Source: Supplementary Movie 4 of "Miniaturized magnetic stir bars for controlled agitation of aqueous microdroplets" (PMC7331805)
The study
The authors make silica-coated iron oxide rods (magnetic nano-stir bars, MNBs) that can be driven by an external alternating magnetic field, and test their use in small aqueous droplets, including droplets of Xenopus laevis egg extract (cytostatic factor arrested, metaphase of meiosis II).

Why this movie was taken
It belongs to a pair of movies of extract droplets with rhodamine-labelled tubulin, which makes microtubules fluorescent. By file order and text, this is the one without magnetic driving, and the next has MNBs driven at 0.1 Hz. This is not certain, because the printed clock is in units t/T, presumably T = 10 s (the 0.1 Hz driving period), and may be used in both. Single-panel spinning-disk confocal view, 63x objective; the colours appear to be a false-colour scale of fluorescence intensity. Droplets of several sizes are surrounded by oil. Frame time 503 ms; clock 0.0 to 5.9 t/T, about 1 min. Scale bar 20 µm.

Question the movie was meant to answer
How do the labelled filaments in the extract droplet behave over time, as a reference for comparison with and without magnetic stirring?

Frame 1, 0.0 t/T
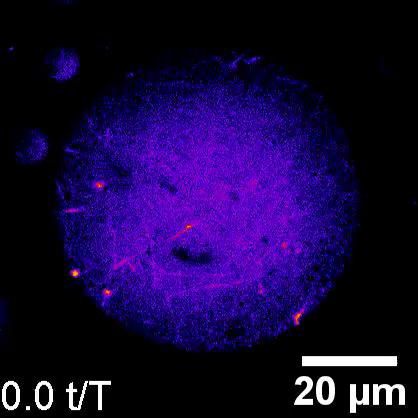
This droplet is Xenopus egg cytoplasm sealed in oil, about 64 µm across, holding tubulin, motors, nucleation factors, membranes and an energy supply. Cytostatic factor keeps it in metaphase of meiosis II, so Cdk1 activity stays high; in spindles and monopoles made in such extracts single microtubules are short and last only about 16-20 s [PMC5814149], while dynein and kinesin-5 gather and slide them into bundles, asters or spindles. Rhodamine-tubulin reports both free dimers and polymer. The movie asks how these filaments move and remodel over about a minute, probably without stirring, as a reference for magnetically driven droplets.

At the start, much of the tubulin is probably soluble or in unresolved short polymer, giving a haze throughout the cytoplasm; its fading toward the rim may simply reflect the droplet's curvature. Some tubulin has assembled into straight rods several micrometres long, bright enough to be bundles rather than single microtubules, scattered in the interior and near the oil interface. Compact bright foci, one with a filament attached, could be small microtubule-organising clusters or tubulin aggregates. An elongated tubulin-poor patch roughly 8 µm long probably contains unlabelled MNBs: in the companion movie, what looks like the same droplet holds such a patch, and there it swings once per clock period. No spindle or dominant aster organises the droplet in this optical section.

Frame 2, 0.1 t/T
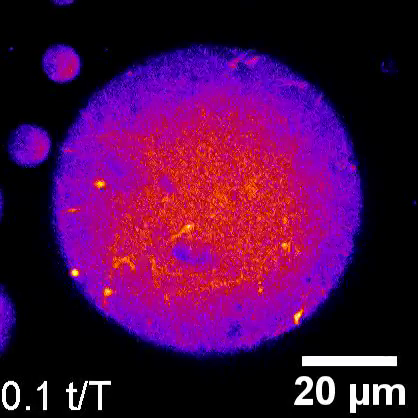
The microtubule bundles and tubulin foci essentially hold their places over this half-second step, so the cytoplasm shows no bulk flow. The filament attached to a focus, the rods near the oil interface and the tubulin-poor patch all keep their positions to within a few tenths of a micrometre, too little to separate motor-driven sliding from thermal jitter in crowded extract.

The droplet has not suddenly assembled microtubules. Rhodamine-tubulin brightens everywhere at once, including in separate small droplets that cannot exchange tubulin through the oil, so this is almost certainly a change in illumination or detection. Polymerisation would redistribute a fixed tubulin pool rather than raise the total.

With its dim periphery now visible, the droplet measures about 64 µm, and soluble tubulin evidently reaches the interface. The small droplets are also brighter on the side facing the field centre, so the central haze probably reflects uneven illumination or out-of-focus light at least partly, rather than tubulin enrichment.

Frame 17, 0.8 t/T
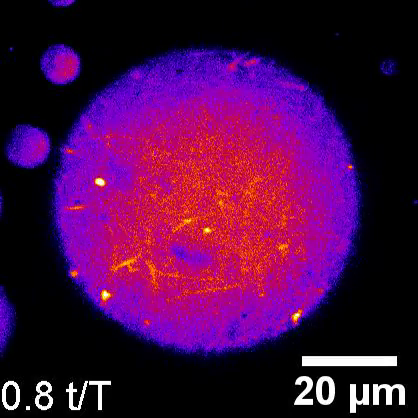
The droplet's microtubule network is rearranging locally, without bulk circulation. The central filament holds still for about four seconds, then moves about 1.3 µm away from the tubulin-poor patch within roughly two seconds and stops, while that patch and the rods at the upper oil interface barely shift, so whole-droplet drift cannot explain it. A compact focus beside the filament shifts about 1 µm the same way, but it starts about a second earlier and also wanders sideways, so the two are not clearly carried together. The burst of about 0.6 µm/s is far above the average 0.03 µm/s of dynein-driven clusters in extract asters [PMC10881172]; an unloaded motor could reach it, but release of a strained link or a small local flow is as likely.

That focus showed up within about a second, too fast for convincing nucleation; it more likely entered the optical section, as other foci brighten or fade in place. Toward the lower left, an arched filament gives way to a straighter rod about 7 µm long, through straightening, tilting into plane or sliding; growth may contribute but is not shown. Thin bundles, some over 10 µm long, run below the patch, yet no aster or spindle emerges.

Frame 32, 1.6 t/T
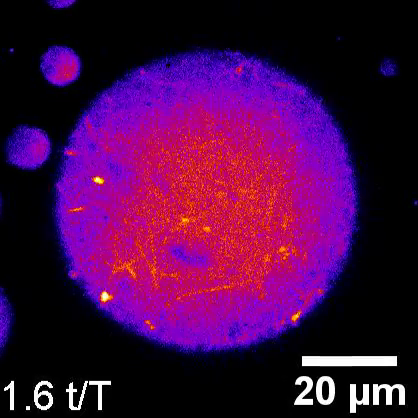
The microtubule network keeps remodelling locally over about eight seconds. The central filament shortens from roughly 4 µm to a compact remnant, which shifts about 0.5 µm, while its neighbouring focus dims almost in place. The filament's short burst of movement has therefore not resumed, which argues against sustained dynein transport as its cause.

Near the lower-left interface, the straight bundle gives way to a fainter, crossed or branched group. Depolymerisation could do this, as could sliding, splaying or tilting out of the section. The two rods at the upper interface survive until late, then one is lost within a second or two. The droplet's outline also contracts by nearly 1 µm, so a small focal shift may explain some of these losses.

The long bundle below the tubulin-poor patch persists, and the bright left-hand focus changes shape and orientation while moving only about 0.5 µm, probably tumbling. The patch keeps its orientation and no structure swings or rotates coherently over most of one clock period, consistent with an undriven droplet.

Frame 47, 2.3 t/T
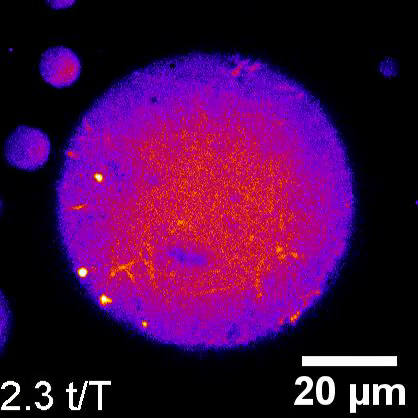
The tubulin structures keep drifting and changing depth, while the network's layout survives. Near the lower-left oil interface, a faint spot becomes one of the brightest foci within a second or two and shifts inward by about 1-2 µm. Recruitment that fast is unlikely; a preformed cluster or aggregate probably entered the optical section. The central companion focus flares, then vanishes within about three seconds with little lateral movement, which fits the reverse.

A second rod again appears beside the survivor at the upper interface, so its earlier loss was probably a move out of section rather than depolymerisation. The large droplet's outline shrinks further, consistent with continued focal drift.

The branched lower-left group persists, suggesting crossed or linked bundles, but the long bundle below the patch fades to a shorter segment. Upper tubulin-poor spots and several lower foci shift about 1 µm in opposite directions, perhaps a slight cytoplasmic turn, though the patch and other foci do not follow.

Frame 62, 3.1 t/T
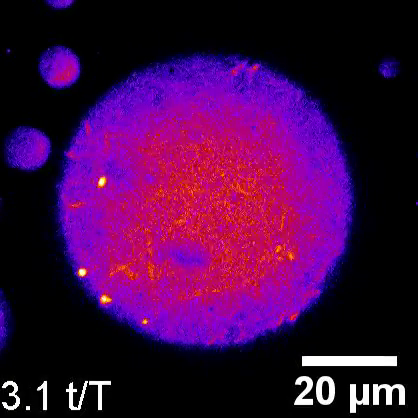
The droplet's microtubule network keeps its architecture while individual structures make brief, independent moves. The bright left-hand focus holds nearly still, jumps inward about 1.5 µm within roughly 1.5 s, then stops and looks more elongated. Foci at the nearby oil interface barely move, so this is not bulk flow. A start-stop move near 1 µm/s could be a short motor pull or the release of a strained link, though thermal tumbling remains possible.

Below the paired right-hand foci, an arched bundle about 9 µm long fades within 1-2 s, then faintly and partly returns. Microtubules cut in egg-extract spindles shorten at about 35 µm per minute [PMC5814149], so losing 9 µm would take some 15 s; depolymerisation is too slow, and tilting out of the section is likelier. The long bundle below the tubulin-poor patch is visible again over about 10 µm, so its earlier fading was probably also not disassembly.

The paired foci swap brightness without converging, and no aster forms. The absence of synchronous rotation still fits an undriven droplet.

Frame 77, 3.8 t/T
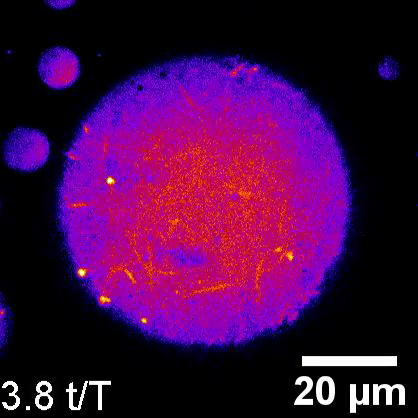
The extract keeps moving individual components while its microtubule bundles stay anchored. The bright left-hand focus, which seemed to have stopped, resumes inward travel: it covers almost 2 µm in about seven seconds, about half of it in a single second, then creeps and becomes rounder. The interface rods beside it stay put, so the droplet is not carrying it. Uneven motor pulling on a crowded network fits, as does a weak local flow with tumbling.

Near the upper-left rim, small tubulin-poor bodies, perhaps vesicles or lipid droplets, travel up to about two micrometres along the interface, away from the stationary upper rods. The leading one slows as it goes.

The long bundle below the patch, the lower-left arch and the bundle below the paired foci stand out more clearly. So does a filament about 6 µm long in the upper interior; it has been faintly traceable near this place since about 2.1 t/T, so it comes into better view rather than assembling now. The others also reappear where they were seen before, so small focal changes explain the gain best. The focus's one-way, uneven travel over most of a clock period still argues against magnetic stirring.

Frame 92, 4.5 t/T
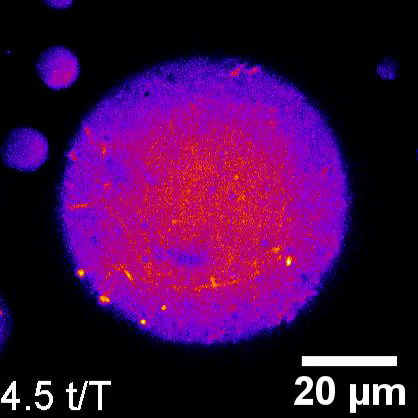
The extract keeps passing small tubulin foci through the imaged plane while its longer bundles hold their positions. The bright left-hand focus ends its inward run, dims over a few seconds with only about 0.5 µm more drift, and is lost by about 4.2 t/T, leaving only faint spots nearby. Because it probably left the section, its earlier travel need not have been motor transport in the plane.

A small focus inside the lower rim appears and disappears repeatedly within a second or two, too quickly for repeated assembly, so it is probably a mobile cluster bobbing in depth. Another focus brightens on the long bundle below the patch and wavers without steady travel, perhaps a cluster caught on it.

Near the lower-left arch, a straight filament about 10 µm long sharpens, then dims within about 1.5 s but stays faintly traceable for several seconds, again more like tilting than disassembly. The tubulin-poor bodies near the upper-left rim now drift about 1.5-2 µm back toward the upper rods and inward, reversing the leading body's earlier travel. Motor runs in one direction would not do this; a slow, wandering local flow or random motion fits better, and the upper rods stay put. The droplet's outline narrows slightly, so focal drift may explain part of the losses.

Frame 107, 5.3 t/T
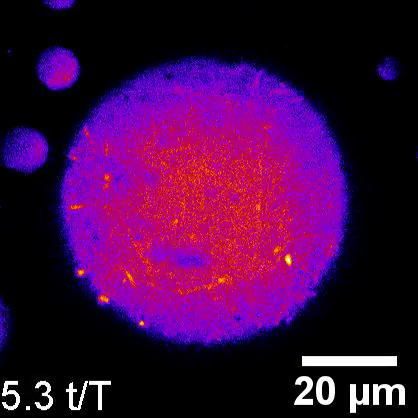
The microtubule structures at the upper oil interface change their long-standing arrangement. The two rods fade over about four seconds; one is almost lost and the other shifts by less than 1 µm while turning steeper. Beyond it, two fainter streaks lie along the upper-right rim. The nearer one is not new: a streak has shown on and off at about this place since the first seconds, so these are probably preformed bundles re-entering the section, not rods that slid there or new assembly. Reorientation of the surviving rod suggests tilting or a weak local tether, so these rods are less firmly anchored than their long stay implied.

The long bundle below the tubulin-poor patch persists over about 11 µm but lies more obliquely, one end having shifted about 1 µm. A focus sits up to 2-3 µm off the bundle at about 5.0-5.2 t/T and one is back on it at 5.3 t/T; if it is the same one, it is only loosely held there. A thin filament sharpens between the patch and the lower-left arch, and the bright right-hand focus barely moves. Bundles lasting nearly a minute may outlive their individual microtubules, which typically turn over within tens of seconds. There is still no aster or coherent rotation.

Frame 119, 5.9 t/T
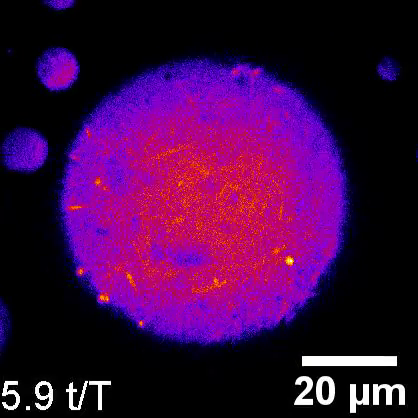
The droplet ends the minute with its network layout intact while individual bundles and foci still reorient. At the upper oil interface, the rod pair comes back: by about 5.6 t/T two bright spots roughly 4 µm apart reappear where the two rods had faded a few seconds before, flanking the same small tubulin-poor body, and persist for about three seconds. One trails a faint tail along the line of the steepened rod. A return within about a second, at the same sites and spacing, fits two lasting bundles tilting or changing depth far better than disassembly and new assembly. Farther along the rim, the streaks thin out until one stays clear.

The left-hand focus fades, then brightens about 2 µm closer to the interface, though a second cluster could have replaced it. The bright right-hand focus rounds up nearly in place, probably by tumbling. The long bundle below the patch is clear over only about 7 µm, but it has flickered like this before; an upper-interior filament about 8 µm long persists, and a short piece of the central filament is still present above the patch.

Over nearly six periods, the tubulin-poor patch turns only slowly, by about 15°, and I see no rotation locked to the clock, aster or spindle: local, unsynchronised motion fits an undriven reference.

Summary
The droplet is metaphase-arrested egg cytoplasm in which soluble rhodamine-tubulin coexists with microtubule bundles and compact tubulin foci. In such extracts, microtubule turnover and motors usually drive remodelling, but neither is labelled here.

The step in signal at 0.1 t/T also occurs in separate droplets, so it reports imaging, not polymerisation. At about 0.5-0.7 t/T, the central filament moves about 1.3 µm in two seconds, then stops; it later shortens, and a short piece drifts on by 2-3 µm and is still there at the end. At about 2 t/T a lower-left interface focus brightens and moves about 1.7 µm inward. From about 3 to 4 t/T, the left-hand focus moves inward unevenly; it is lost by 4.2 t/T, and that focus or another is present nearby at 5.9 t/T. Bundles below the tubulin-poor patch and in the upper interior flicker but return in place, faster than the roughly 35 µm per minute at which cut extract microtubules shorten [PMC5814149], so they probably tilt or change depth rather than disassemble. The upper interface rods likewise fade by 5.3 t/T and return by 5.6 t/T. No aster or spindle forms.

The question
The filaments keep a recognisable layout for about a minute while individual bundles and foci shift by 1-3 µm, reorient and enter or leave the section, out of step with one another. The frames at 0.8, 3.1, 4.5 and 5.9 t/T show this best, without bulk circulation or clock-locked rotation. The tubulin-poor patch turns by only about 15° in all, and the interior pattern loses similarity to itself steadily with time, with no return after one period.

The companion movie, apparently of the same droplet, gives the contrast. There the patch swings through nearly 90° once per 10 s in the first three periods, a bright central filament changes with it, and the interior pattern partly regains its similarity after one period. So this movie is very probably the undriven reference: without the field, motion is local and unsynchronised; with it, the patch and its surroundings move with the clock. The field itself is not shown, and single-plane imaging with focal drift prevents reliable rates of assembly, disassembly or transport.

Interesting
1. Some tubulin structures stay at the oil interface: a rod pointing inward on the left and two lower-left foci are seen from 0.0 to 5.9 t/T. The rod hardly moves, but each focus shifts by about 1.6 µm, one along the rim and one inward, so only the rod looks firmly held. It may be anchored by surfactant, membrane or dynein, or be an adsorbed aggregate. Persistence is fairly certain, anchoring is not. Inhibiting dynein, changing surfactant and adding nocodazole would separate these.

2. The tubulin-poor patch, about 8 µm long, lasts throughout while a bundle some 15-20 µm long runs below it. Because its counterpart swings with the clock in the companion movie, it very probably contains a cluster of MNBs that excludes tubulin; membrane or organelles caught around the rods remain possible. Transmitted light with a membrane dye, and droplets without MNBs, would test this.

3. The large droplet's outline narrows from about 64 to 60 µm between 0.8 and 5.9 t/T, while the small upper-left neighbour widens slightly. In the companion movie the changes are reversed: the large outline widens by about 5 µm and the neighbour narrows. Focal drift across droplets of different height explains both; water loss does not. So some bundles probably fade because the plane moves. Repeated z-stacks with an inert volume dye would confirm it.

